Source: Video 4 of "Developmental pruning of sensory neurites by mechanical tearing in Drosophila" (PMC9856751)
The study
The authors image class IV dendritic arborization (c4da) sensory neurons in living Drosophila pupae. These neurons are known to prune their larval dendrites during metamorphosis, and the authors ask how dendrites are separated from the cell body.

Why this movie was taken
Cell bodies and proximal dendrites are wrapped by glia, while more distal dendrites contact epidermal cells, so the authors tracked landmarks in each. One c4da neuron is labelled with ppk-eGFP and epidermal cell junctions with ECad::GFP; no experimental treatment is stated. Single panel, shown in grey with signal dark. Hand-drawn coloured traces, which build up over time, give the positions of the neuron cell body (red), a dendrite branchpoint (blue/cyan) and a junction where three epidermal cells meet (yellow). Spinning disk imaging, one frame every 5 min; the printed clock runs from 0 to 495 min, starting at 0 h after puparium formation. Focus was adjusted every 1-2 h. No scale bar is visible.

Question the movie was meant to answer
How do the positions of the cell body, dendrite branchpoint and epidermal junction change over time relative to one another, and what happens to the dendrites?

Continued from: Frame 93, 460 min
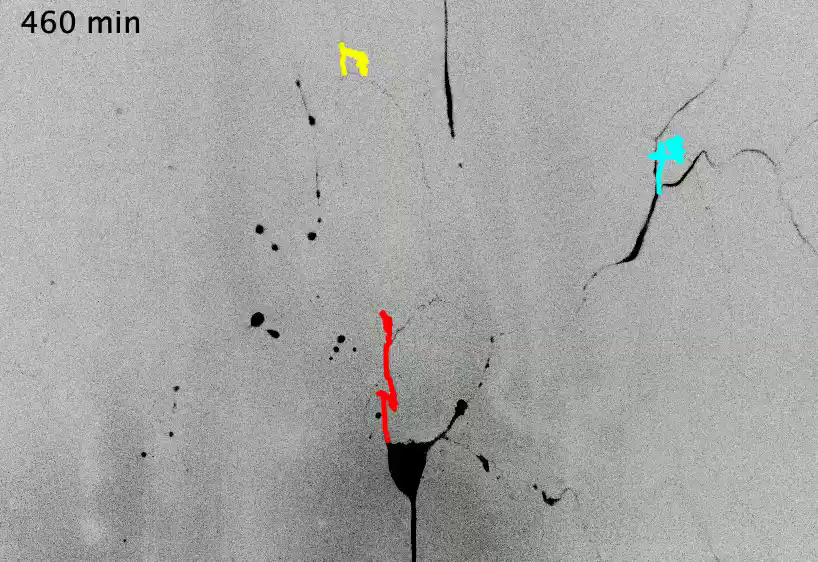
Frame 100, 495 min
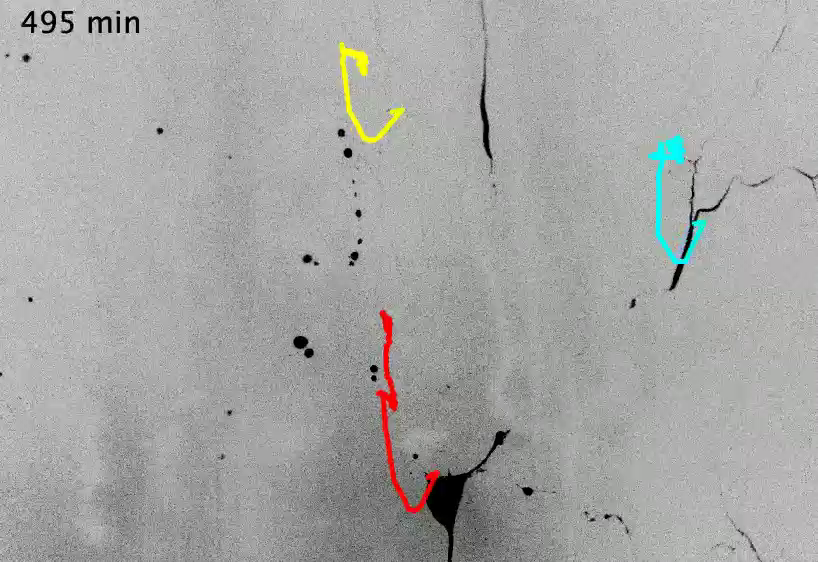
The body wall or whole pupa now carries everything together: soma, branchpoint, epidermal junction and detached pieces first move toward the axon side, then turn sideways and partly back by 490 min, along nearly parallel paths. Their spacing barely changes, unlike the uneven movement up to 460 min, so this late shift should add little stretch.

The neuron's remnants still break down. The tracked dendrite's thin tail shortens and by 495 min leaves a bead beyond a clear gap, while a lateral pair of fragments rounds up, probably as membrane tension reshapes pieces with failing cytoskeleton. The main stump loses the beads past its bulb, keeping a short tip. The soma, stump and presumed axon stay joined; clearance by epidermal cells remains unproven.

Over the whole movie, the soma moves away from both epidermal landmarks mainly before and during the major cuts. That fits traction helping to sever locally weakened dendrites, but timing alone cannot prove force was required.

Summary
The c4da neuron starts metamorphosis with an intact arbor, its cell body and proximal dendrites wrapped in unlabelled glia and its distal dendrites on the epidermis. In the first hour soma and epidermis drift together while processes straighten; the soma then hops briefly away from the axon side and falls back by about 80 min. A thin lateral dendrite swells and narrows from about 85 min and is probably severed by 180 min. From about 115 min the soma creeps toward the axon side, until about 390 min, while the epidermis barely moves. One main trunk beads by 240 min and the other thins from about 255 min. By 340 min most dendrites are cut from the soma, although fine tethers may last until about 425 min. The pieces then bead, buckle or round up, while the soma and presumed axon stay joined. After about 440 min the tissue shifts strongly, and from 460 min all three landmarks move together. Tissue movement probably stretches dendrites while cytoskeletal breakdown, known from other work, weakens them locally.

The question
The movie answers the positional part clearly. Between 115 and 390 min the soma moves nearly two cell-body widths toward the axon side, while the branchpoint and epidermal junction stay nearly fixed. The straight-line distance from soma to branchpoint grows by about a tenth before the tracked trunk thins (255 min) and by about a fifth by 390 min. From about 395 to 420 min the soma slips partly back and the epidermal landmarks shift sideways. Between 440 and 460 min the junction lags the soma again; from 460 to 495 min all three travel in parallel, so relative displacement nearly stops. Dendrites thin, bead and break near the soma during the divergent phase (180, 270 and 340 min). Whether displacement causes severing is only partly answered: timing and one recoil fit, but force is not measured and this is one neuron. Refocusing adds uncertainty, and the ECad::GFP-like outlines are hard to see by 270 min, so the junction's late track rests largely on the authors' tracing.

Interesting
1. The axon-side process buckles by 240 min as the soma approaches, yet still thins and breaks by about 310 min. Its fork moves with the soma but less far, so it should be slackened, and stretch may be unnecessary for some cuts. I am moderately sure, since its far end was not tracked. Laser-cutting dendrites to release tension, or imaging microtubules alongside, would test this.

2. Severed beads near the soma move about as far as it does, forward until 390 min and then partly back, while distal lateral pieces move much less. Surrounding tissue, perhaps glia, probably carries them, creating a strain gradient across proximal dendrites. I am fairly sure of the shared movement but not of the carrier. Labelling glia and epidermis separately and ablating glia would test it.

3. As the fork knot's links to its daughter dendrites fail, the knot springs toward the soma and the tracked dendrite's end draws back the other way and turns wavy (315-325 min). The gapped neck between knot and soma then looks continuous before parting by 335 min. Recoil on both sides suggests that the dendrite was under tension, and that a beaded neck need not yet be cut. My confidence is moderate, because frames are 5 min apart and degeneration could also shorten the free end. Faster z-stacks with a membrane marker, and recoil measured after laser cuts, would test it.

